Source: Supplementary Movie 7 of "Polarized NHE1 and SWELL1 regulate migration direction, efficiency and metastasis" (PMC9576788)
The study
The authors study how ion transporters and channels, including the chloride channel SWELL1, contribute to the migration of human breast cancer cells in narrow channels, using knockdowns and light-controlled proteins.

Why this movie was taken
It tests RhoA activation in a cell lacking most of its SWELL1. One MDA-MB-231 cell with SWELL1 knocked down migrates in a collagen-coated channel 10 µm wide. It expresses OptoGEF-RhoA (a RhoA activator fused to Cry2-mCherry) and CAAX-CIBN-GFP, a membrane-bound partner. Blue (488 nm) light is designed to bring the activator to the membrane where the light falls. The single panel is confocal fluorescence; the red is most likely the mCherry on OptoGEF-RhoA. Light is applied at the leading edge, after 4 min according to the movie caption (the related figure legend says just after time 0), in 1 s pulses every 10 s; a yellow box outlines the initial lit area. The printed clock (min:sec) runs from 00:00 to 14:20 over 87 frames, about 10 s apart. Scale bar 10 µm.

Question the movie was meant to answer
How do the shape and movement of a SWELL1-knockdown cell respond, if at all, when RhoA is activated by light at its leading edge?

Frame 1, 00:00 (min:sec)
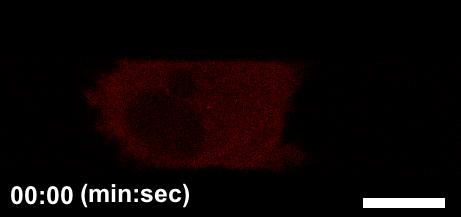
This MDA-MB-231 cell fills its narrow channel like a plug, so its movement probably depends on water flow through the cell as well as on actin and myosin. In work on confined cells, ion and water uptake at the front, with loss at the rear, helps push the cell forward. SWELL1, a volume-regulated anion channel, lets chloride leave and water follow. RhoA drives actomyosin contraction through ROCK and formins, and usually supports rear retraction. Here most SWELL1 is gone, and light will recruit the RhoA activator to CIBN on the leading membrane. The test is whether contraction there can still stall, reshape or reverse the cell when chloride-driven water loss is impaired.

For now the activator looks unrecruited: OptoGEF-RhoA's mCherry is spread through the cytoplasm, with no clear enrichment at either end. It is weaker in a large oval region, most likely the nucleus, and in a small round one beside it, perhaps a vacuole or nuclear lobe. The cell presses along both walls and is about 27 µm long. One end, nearer the nucleus, is tapered and ragged; the other is concave, with extensions hugging the walls. The concave end may be the front, since nuclei often sit rearward, but one frame cannot establish direction.

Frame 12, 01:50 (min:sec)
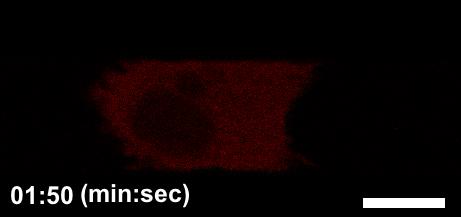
The cell is creeping toward its concave end, which supports the earlier guess that this is the front. Its protrusion is uneven: the sheet along one wall advances about 1.5 µm, while the middle of the edge hardly moves, so the concavity deepens. Along the opposite wall, the blunt extension sharpens into a fine spike by 00:20, shortens again by 01:10 and is back by 01:50, so this side is still probing rather than advancing steadily. Such wall-hugging growth probably reflects actin assembly and adhesion on the collagen-coated walls, though actin is not labelled here.

The nucleus shifts just under 1 µm the same way, mostly in the first 70 s. The ragged rear fluctuates and ends only slightly forward, perhaps because remaining adhesions hold it back. Losing most SWELL1 therefore has not stopped slow forward movement, but without a control its effect on speed cannot be judged.

OptoGEF-RhoA remains cytoplasmic, with no build-up at the front membrane, and no stimulation box has appeared. This looks like a pre-stimulation baseline, fitting the caption's 4-min start better than the legend's.

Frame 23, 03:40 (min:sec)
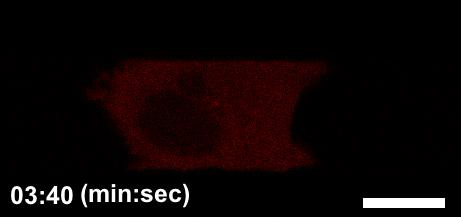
The cell keeps advancing before any visible stimulation, and its front is now catching up between the two walls. The sheet along the leading wall gains about 1.5 µm, while the middle of the edge, which hardly moved before, now advances roughly 0.7 µm. Along the opposite wall, the thin spike gains little length, but cytoplasm fills in behind it and broadens it into a wedge. This suggests that an exploratory extension is being consolidated, probably by actin assembly and new contacts with collagen.

The nucleus again moves forward by about half a micrometre. At the rear, the main body draws in along one flank, but a thin, ragged strand remains behind and reaches slightly farther back by the end. It could be a retraction fibre held by adhesions or a small rear protrusion.

OptoGEF-RhoA stays cytoplasmic, without front enrichment, so these changes extend the baseline: slow advance with incomplete rear release.

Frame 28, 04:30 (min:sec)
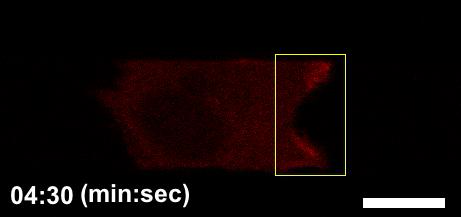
Light is now drawing the RhoA activator to the leading membrane. Stimulation starts at 04:00, settling the timing in favour of the caption. OptoGEF-RhoA shows no clear enrichment at 04:10, gathers faintly at the front by 04:20, and is distinctly concentrated there by 04:30, as expected if lit Cry2 binds CIBN. It builds up mainly in the two wall-hugging extensions and less in the middle of the concave edge, perhaps because the thin extensions hold more membrane per volume. The cytoplasm dims meanwhile by about a tenth, consistent with a draining soluble pool, although bleaching could contribute.

The front has not retracted. The extension on the formerly lagging side reaches about 1.5 µm farther, though much of that came before visible recruitment and brighter signal makes its tip easier to see. The rear strand shortens slightly. Recruitment shows where the activator is, not RhoA activity; any contraction through ROCK and myosin has yet to reshape the cell clearly.

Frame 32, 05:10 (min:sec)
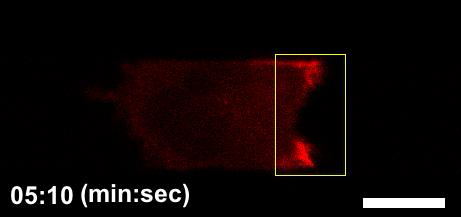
The leading edge has begun to contract, the first visible shape change after the activator's arrival. OptoGEF-RhoA keeps concentrating in both wall-hugging extensions. They hold nearly steady until about 04:50, then shorten by roughly 0.5 µm on one wall and 1 µm on the other, while the middle of the edge barely moves, so the concavity becomes shallower. Starting where recruitment is strongest, within a minute of the light, this fits RhoA driving ROCK-dependent myosin contraction and breaking front contacts. Neither RhoA activity nor myosin is labelled, and thinner extensions could also concentrate the signal.

Activator also lines one wall about 3 µm behind the lit box, probably through lateral spread of membrane-bound complexes, diffusion of activated Cry2 or stray light.

At the rear, one flank draws away from its wall while the thin strand reaches about 1 µm farther back. That strand could be an early rear protrusion, but the body has not reversed. Low SWELL1 therefore has not prevented local front retraction; whether the cell can repolarise remains open.

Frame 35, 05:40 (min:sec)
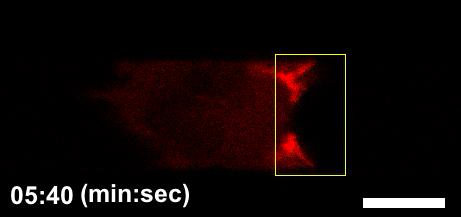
RhoA-driven contraction appears to be pulling the inner leading edge rearward while its outer tips stay anchored. The activator-rich edges of both extensions move back about 1.5-2 µm, but their tips on the walls retreat less than 1 µm or hardly move, drawing the extensions into thin strands. These are probably retraction fibres held by contacts with collagen, so contraction is outpacing adhesion release. The middle of the edge slips back only about half a micrometre.

Beside one wall, the activator-lined band bends inward by about 1 µm, leaving only faint signal against the wall. The cortex is probably being pulled off the wall or folded there. OptoGEF-RhoA also becomes denser in the contracting areas; continued recruitment and bunching of membrane could both contribute.

The rear changes at the same time, in both directions. One flank draws forward by more than 1 µm, continuing its retreat, while cytoplasm broadens the base of the strand and the other corner spreads back slightly. The strand's tip swells into a small bulb at 05:20-05:30 that is gone by 05:40 without advancing, as a brief pressure-driven bleb might. The rear is therefore not acting as a new front, and the cell has not reversed.

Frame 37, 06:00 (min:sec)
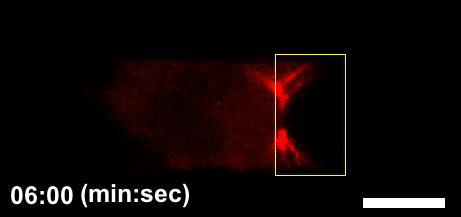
RhoA-driven contraction is now drawing the front inward as well as rearward, probably gathering the cortex away from both walls. The two dense OptoGEF-RhoA patches slip back another 1-1.5 µm and close on each other, narrowing the gap between them from roughly 4 to 2.5 µm. The middle of the edge retreats only about half a micrometre, so the patches now lie almost level with it. Inward tension from an actomyosin arc could do this, though myosin is unlabelled.

The extensions also fray into several strands that still reach toward the walls: one side shows a second strand by 05:50, the other splits by 06:00. This supports retraction fibres held at separate contacts. The activator-lined band behind the lit box tilts farther inward, favouring cortical detachment or folding.

At the rear, the strand's outer part fades and its base becomes blunter, without clear spreading beyond it. That weakens the early rear-protrusion reading: the front is collapsing, but reversal has not visibly begun.

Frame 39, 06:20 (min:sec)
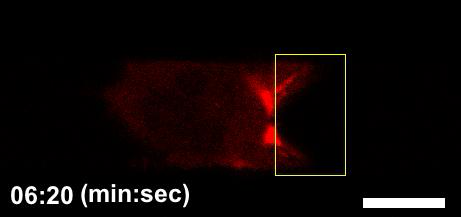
The whole leading edge is now giving way: its middle, which had lagged, slips back about 1 µm, nearly keeping pace with the two OptoGEF-RhoA patches, which retreat roughly 1.5 µm. The patches also draw together, from about 2.5 to 1.5 µm apart, and become compact. This strengthens the idea of a contractile arc spanning the front, probably RhoA-driven actomyosin, although membrane bunching could produce the same density.

The strands to the walls dim while their outer ends barely move, so contacts with collagen seem to persist as activator-rich membrane is drawn into the patches. Activator also gathers at the wall on the other side, about 4 µm behind the lit box, probably by lateral spread or local membrane folding.

The rear becomes a smoother, blunt wedge, and faint cytoplasm appears farther back along one wall. Displaced cytoplasm may be filling that space, but the rear tip has not advanced, so reversal is still not evident.

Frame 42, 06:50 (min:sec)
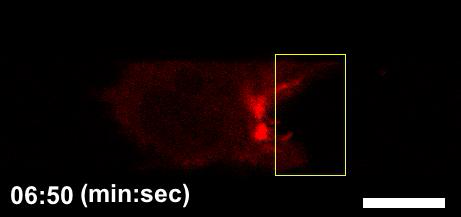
The contracted front is now closing into one midline focus, while the strands tying it to the walls begin to give way. The two OptoGEF-RhoA patches move back another 1 µm or so, more slowly than before, and the gap between them narrows from about 1.5 to 0.5 µm. This is what a shortening actomyosin arc would do, though myosin remains unlabelled. On one side, a straight strand still points toward the wall at 06:40, but by 06:50 it is a short, curled piece swung inward, suggesting that a contact failed and tension was released. The opposite strand persists, its link to the patch faded.

Yet dim cytoplasm fills both wall corners, and a faint sheet reaches about 2 µm farther along one wall. Pressure-driven filling or renewed protrusion could explain this, so retraction is not uniform.

At the rear, one corner spreads back by roughly 1 µm and the faint tip lengthens slightly. This revives the possibility of early rear protrusion, but the body has not clearly reversed.

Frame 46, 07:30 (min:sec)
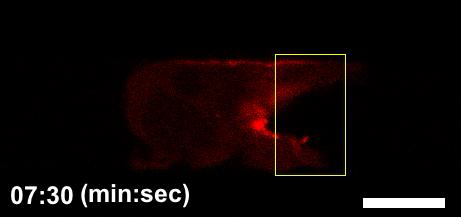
The cell has stopped pulling its front back and is pushing out along both walls again. The midline OptoGEF-RhoA focus holds its position, while dim cytoplasm beside it extends about 2-3 µm, passing the lit box on one side. Contraction at the centre probably anchors the notch as pressure or new actin assembly drives these wall-hugging lobes. The patches nearly merge, then one becomes diffuse. The curled strand straightens by 07:10, then looks fragmented, so my earlier reading of a failed contact was too firm.

Behind the front, the cell margin indents from one wall, visibly by 07:10, suggesting local cortical detachment.

Between 07:20 and 07:30 the ragged rear becomes smooth and rounded, its tip disappears, and activator lines the opposite wall. Rear release and wider membrane recruitment could explain this, but so many simultaneous changes within 10 s may reflect a focus shift. Rear protrusion is not supported here, and the cell has not reversed.

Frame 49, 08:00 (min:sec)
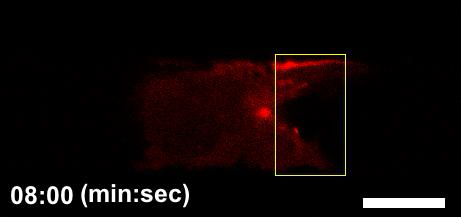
The front is refilling and the rear is drawing in, so the cell is shortening in its original direction rather than reversing. The notch advances about 1.5-2 µm, leaving the compact OptoGEF-RhoA focus behind the edge instead of at it. The focus itself drifts roughly 1.5 µm, mostly toward one wall, which weakens my idea that it firmly anchors the notch; it may be a contracted membrane fold or internalised membrane.

Beside that wall, activator builds up into a dense band within the lit box while the lobe tip gains less than 1 µm. Lit membrane is evidently still recruiting activator, but this is not yet causing retraction there. Just behind the box, a small gap opens at the margin by 07:40, and farther back the body peels about 1.5 µm off the wall, leaving a faint strand, probably a retraction fibre.

The rounded rear shifts forward about 1.5 µm, mostly after 07:40. Spread of contraction or ordinary rear release could explain it. The nucleus loses its sharp outline over the same half minute, so the body may also be tilting or lifting within the channel.

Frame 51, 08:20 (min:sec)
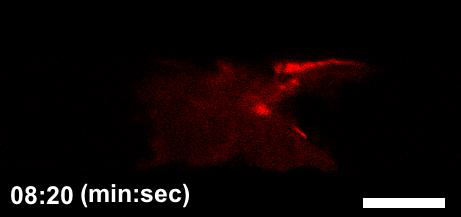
The cell is pulling its body away from one wall while the front lobe on that wall stays attached, so the two are now joined by a narrower neck. Most of this happens after 08:10. The margin behind the lobe sinks inward by about 1-2 µm but stays pinned at one pointed spot farther back, probably a surviving collagen contact. A small gap also opens between the OptoGEF-RhoA-rich band and the body, and the loose streaks beside it gather into a slanted row of clumps leading toward the focus. Tension along a contracted cortex or membrane fold would explain this, though myosin is unlabelled.

The lobe itself does not retract, and the opposite one fills and gains about half a micrometre, so activator-rich membrane can coexist with a persistent front. A short, straight activator line appears on the notch edge, perhaps a fold seen edge-on.

The rear draws in by about 1 µm, with no reversal. The box has disappeared by 08:20, but it marks only the area first lit, so this does not show that stimulation has stopped. The activator would linger in either case, because Cry2-CIBN pairs take about 5 min to separate in other work (PMC5309899).

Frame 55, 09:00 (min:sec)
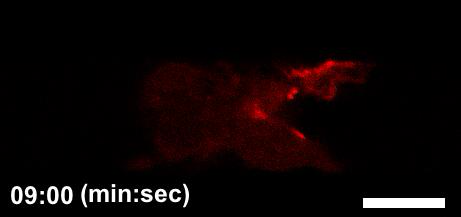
Contraction appears to be detaching cortex on both sides of the cell while the front lobes remain in place. On the wall where the neck formed, the back of the OptoGEF-RhoA band draws inward by about 1 µm and forward by roughly 1.5 µm, yet the lobe tip holds. From 08:40 that lobe crumples, and by 09:00 activator outlines its irregular inner margin, suggesting slack, folded membrane as well as spread of the activator-CIBN complexes. The row of clumps condenses, while the central focus hardly moves. The pointed attachment behind the neck fades, probably released.

Along the opposite wall the body arches inward by about 1-2 µm, mostly after 08:30, creating a waist; that side's lobe instead tapers and gains almost 1 µm. RhoA effects may be spreading, but ordinary cortical contraction could also do this.

At the rear, one side rounds up while a thin strand along the other wall reaches about 1.5 µm farther back. This renews the possibility of rear protrusion, although the body has not followed.

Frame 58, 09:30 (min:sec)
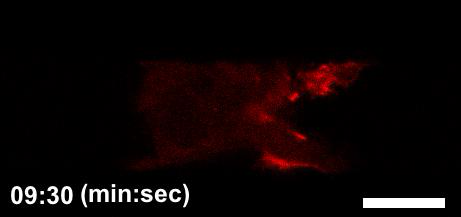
The contraction that peeled the cell off one wall now seems to be repeating along the other. OptoGEF-RhoA appears there as a faint line under the lobe at 09:10 and becomes a dense band by 09:30. Its rear end lifts off the wall and moves forward, each by about 1 µm, so the waist extends toward the front. Shortening cortex could bunch or fold membrane there, though such rapid build-up could also mean fresh recruitment if the light is still on.

In the opposite lobe, the wall-lined band breaks into a mottled clump as the gap to the body widens, consistent with collapsing, crumpled membrane. Both lobe tips nevertheless hold, and the central focus fades.

At the rear, cytoplasm fills one corner out to the wall, while the opposite strand thickens and joins the body more broadly. This strengthens the case for rear spreading, perhaps driven by displaced cytoplasm, but the cell has not clearly reversed.

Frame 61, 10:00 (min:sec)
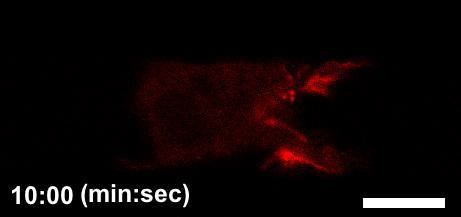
Contraction along the second wall keeps pulling cortex inward, now against a visible tether, while the lobe ahead of it protrudes. The densest OptoGEF-RhoA moves about 0.5-1 µm off the wall and 1-1.5 µm forward, and a thin strand trails back toward the wall from 09:40, probably a retraction fibre on a surviving contact. Beyond it, dim cytoplasm pushes that side's lobe about 2 µm farther along the wall. Pressure from the contracting cortex behind could drive this, or new actin assembly could.

In the opposite lobe, the mottled clump narrows into streaks converging on the neck, while its tip stays on the wall. Crumpled membrane is probably being stretched between that anchor and the contracting neck. Beside it, one activator clump splits into two and then three beads, perhaps a thin membrane tube pearling or vesicles forming. Activator now lines the notch edge from the central focus outward, by spread along the membrane or a fold turning into view.

At the rear, the filled corner rounds off again and the strand thins while reaching about 1 µm farther back. This weakens my case for broad rear spreading; there is still no clear reversal.

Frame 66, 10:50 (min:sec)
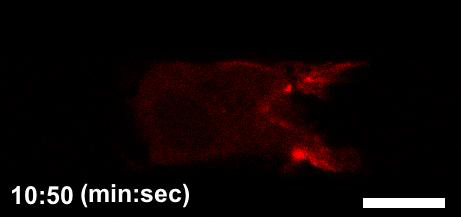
Contraction along the second wall has pulled its cortex into a compact focus and freed it from its tether. The densest OptoGEF-RhoA moves roughly 1.5 µm forward and rounds up, mostly by 10:40, while the strand trailing to the wall fades, probably because its collagen contact released. The lobe ahead keeps its place and fills with activator-containing cytoplasm, so this remains local gathering behind a persistent front. The middle of the front gains ground too: as the straight line on the notch edge fades, dim cytoplasm advances the notch by about 1 µm.

Near the opposite neck, the three beads coalesce into one bright spot by about 10:40, which weakens the idea of a tube breaking into vesicles and favours connected membrane folds drawn together. The gap beside them narrows as the lobe's streaks loosen, perhaps as tension eases there.

At 10:50 activator newly lines the wall about 3-8 µm behind that neck, suggesting wider membrane spread, though a single frame cannot exclude a focus shift. The rear strand dims without the body following, so there is still no reversal.

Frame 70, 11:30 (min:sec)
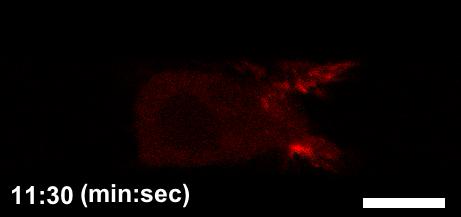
The lobes that had held through earlier contraction are now giving ground, mainly on one side. The lobe on the second wall, behind whose OptoGEF-RhoA focus the tether faded earlier, shortens by about 2 µm, with the focus shifting nearly 1 µm inward and a gap opening beneath it. The opposite tip slips back only about half a micrometre as its lobe becomes ragged. Failing collagen contacts under sustained actomyosin tension would explain both. The middle of the edge roughly holds its place, so the front does not retract as a whole.

The activator lining the wall behind the neck was real recruitment or spread, not just a focus shift: it thickens at 11:00, then breaks into clumps as the body draws about 1 µm inward, leaving them near the wall. Detached, crumpled cortex is likely.

At the rear, one corner spreads back about 1 µm and the end squares off, but most of its edge barely moves. Front loss with slight rear spreading hints at early repolarisation, but displaced cytoplasm could do the same.

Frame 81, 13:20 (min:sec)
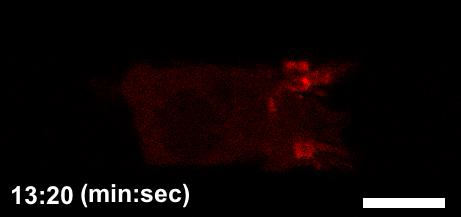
The cell is filling outward again, recovering its front despite activator persisting there. The second-wall lobe keeps shortening until about 12:10, its OptoGEF-RhoA arched over a gap from the wall. From about 12:20 the gap closes, faint cytoplasm advances through much of the notch by 2-5 µm, and that lobe re-extends about 2.5 µm. The body also refills the waist and neck along both walls. Pressure-driven flow through a weakened cortex, or renewed actin assembly, could explain this, so contraction is not holding the front back.

Activator condenses into a compact patch on the second wall, and a blocky patch appears on the other by 13:00, suggesting fresh recruitment as membrane regains the wall. The older central focus stays behind the advancing edge.

At the rear, one corner spreads back about 1.5 µm with a faint extension beyond, while the other draws slightly forward. The nucleus barely shifts. This two-ended spreading weakens my hint of repolarisation: the cell has elongated, not reversed, though whether its volume rose cannot be judged in one plane.

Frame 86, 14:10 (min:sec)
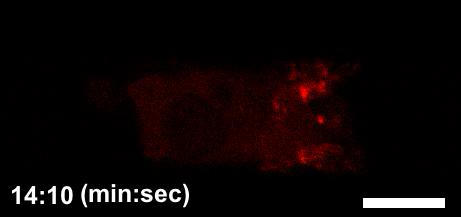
The refilled front is now puckering inside its thin midline sheet rather than retracting. From 13:40 the dim sheet thins and a gap opens beside one lobe. By 13:50 OptoGEF-RhoA marks a streak about 3 µm long within it, which by 14:10 has condensed into a compact spot near its inner end. Faint material still lies ahead of the spot, and the sheet's outer margin stays where it was at 13:20 or slightly farther out. Recruitment to newly protruded membrane followed by local actomyosin contraction would fit; a sheet folding or partly leaving the focal plane could look similar.

On the wall with the blocky patch, activator breaks into fainter clumps while the brightest focus shifts more than 1 µm inward, suggesting cortical detachment. The opposite patch loosens into forward-pointing streaks. Both lobe tips hold, so their collagen contacts probably persist.

At the rear, the faint extension becomes a separate-looking blob, perhaps joined outside the plane, while the nearby corner pulls slightly off the wall by 14:10. This weakens the case for rear protrusion. Ten minutes after stimulation began, low SWELL1 has permitted repeated local contraction, but the cell has not visibly reversed.

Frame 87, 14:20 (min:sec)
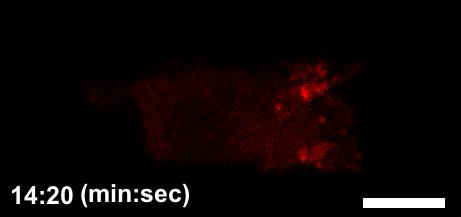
The cell ends the movie still pointing in its original direction, with a patchily contracted front and no effective new front at the rear. In these last 10 s the main OptoGEF-RhoA patches on both walls keep their places. The midline spot dims, while two diffuse streaks behind the notch tighten into a bead, perhaps as membrane folds gather. A faint sheet arcs ahead of the midline spot almost as far as the lobe tips, and a strand still reaches toward one wall, so the front remains spread and tethered.

At the rear, one corner draws forward about 1 µm while the faint blob beyond the other persists without pulling the body after it, more like a trailing remnant than a leading protrusion.

RhoA recruitment therefore probably triggered repeated local contraction, but not reversal, within about 10 min. In the study's companion movie, an OptoGEF-RhoA cell carrying SWELL1-iRFP moved both front and rear back by about 4 µm within 4 min of front illumination. The contrast fits a need for SWELL1-dependent water loss to turn contraction into reversal, but with one cell of each kind, and no volume or water-flow readout, it cannot establish it.

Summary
This SWELL1-knockdown cell plugs its channel. Its movement probably combines actin, adhesion to collagen, actomyosin contraction and water flow, none of which is labelled. Before light (00:00-03:50) it crept forward on wall-hugging extensions, with OptoGEF-RhoA cytoplasmic. After stimulation began at 04:00, the activator gathered at the front by 04:20-04:30. From about 04:50 the leading edge pulled back, and by 06:50 two activator-rich patches had drawn almost together at the midline, as expected if RhoA drives a contractile arc. Retraction did not last: by 07:30 lobes extended along both walls again, and the rear drew forward until about 08:30. The cortex peeled inward behind the lobes, first along one wall (07:40-08:20), then along the other (09:10-10:40), while the lobe tips mostly held. One lobe gave ground between 11:00 and 12:10, the front refilled from 12:20 to 13:20, and its midline sheet puckered by 14:10 without its outer edge retreating. At 14:20 the lobes reached about 4-5 µm beyond their 04:00 positions, and the main rear edge was about 5 µm ahead of its start, nearly 4 µm of that gained after light. By the scale bar the cell is about 13 µm across in a nominally 10 µm channel, so these lengths may be up to a third too large.

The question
The cell responded in shape but did not reverse. Activator recruitment (04:20-04:30) was followed by front retraction (04:50-06:50), then repeated local detachment and folding (07:40-14:10). Over the ten minutes of the response, both front and main rear edge nevertheless ended farther forward. The nucleus gained only about 1 µm, and rear extensions came and went without drawing the body after them (10:00, 14:20). The study's companion movie of an OptoGEF-RhoA cell carrying SWELL1-iRFP shows what reversal looks like: after at least 20 min of forward migration, light at its front moved both ends back by about 4 µm within 4 min. Low SWELL1 therefore did not prevent contraction-like changes, but the coordinated backward movement was absent. This agrees with SWELL1 being needed for reversal. It does not prove it: there is one cell of each kind, and no unlit knockdown cell, RhoA activity readout, or measure of volume or water flow.

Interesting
First, wall-hugging lobes persisted and even grew while rich in activator (08:00, 10:00). Collagen contacts may outweigh contraction there. The activator may also promote protrusion itself: membrane recruitment of the RhoA activator ARHGEF11 can cause protrusion through Cdc42 when its level is high (PMC12113259), and the published optoGEF-RhoA tool uses that protein's catalytic domain (PMC5309899). I am confident of the coexistence, but not the cause, nor that this study used the same version. Imaging paxillin with RhoA and Cdc42 sensors, or lowering collagen density, would test it.

Second, the front alternated between retraction and refilling (04:50-06:50, 07:30, 11:30, 12:20-13:20). Pressure may refill it when the cortex weakens, or actin may reassemble. I am moderately sure of the alternation, less so of any rhythm. Measuring volume in 3D, with ROCK or Arp2/3 inhibition, could separate these.

Third, activator condensed into compact foci, beads and clumps (06:50, 08:00, 10:00, 14:20), some outside the initial lit area. These could be folded membrane, internalised membrane or Cry2 clusters; folding is my tentative preference. Imaging CIBN-GFP with a membrane dye and an endocytic marker, plus a Cry2 construct lacking the RhoA activator, would distinguish them.

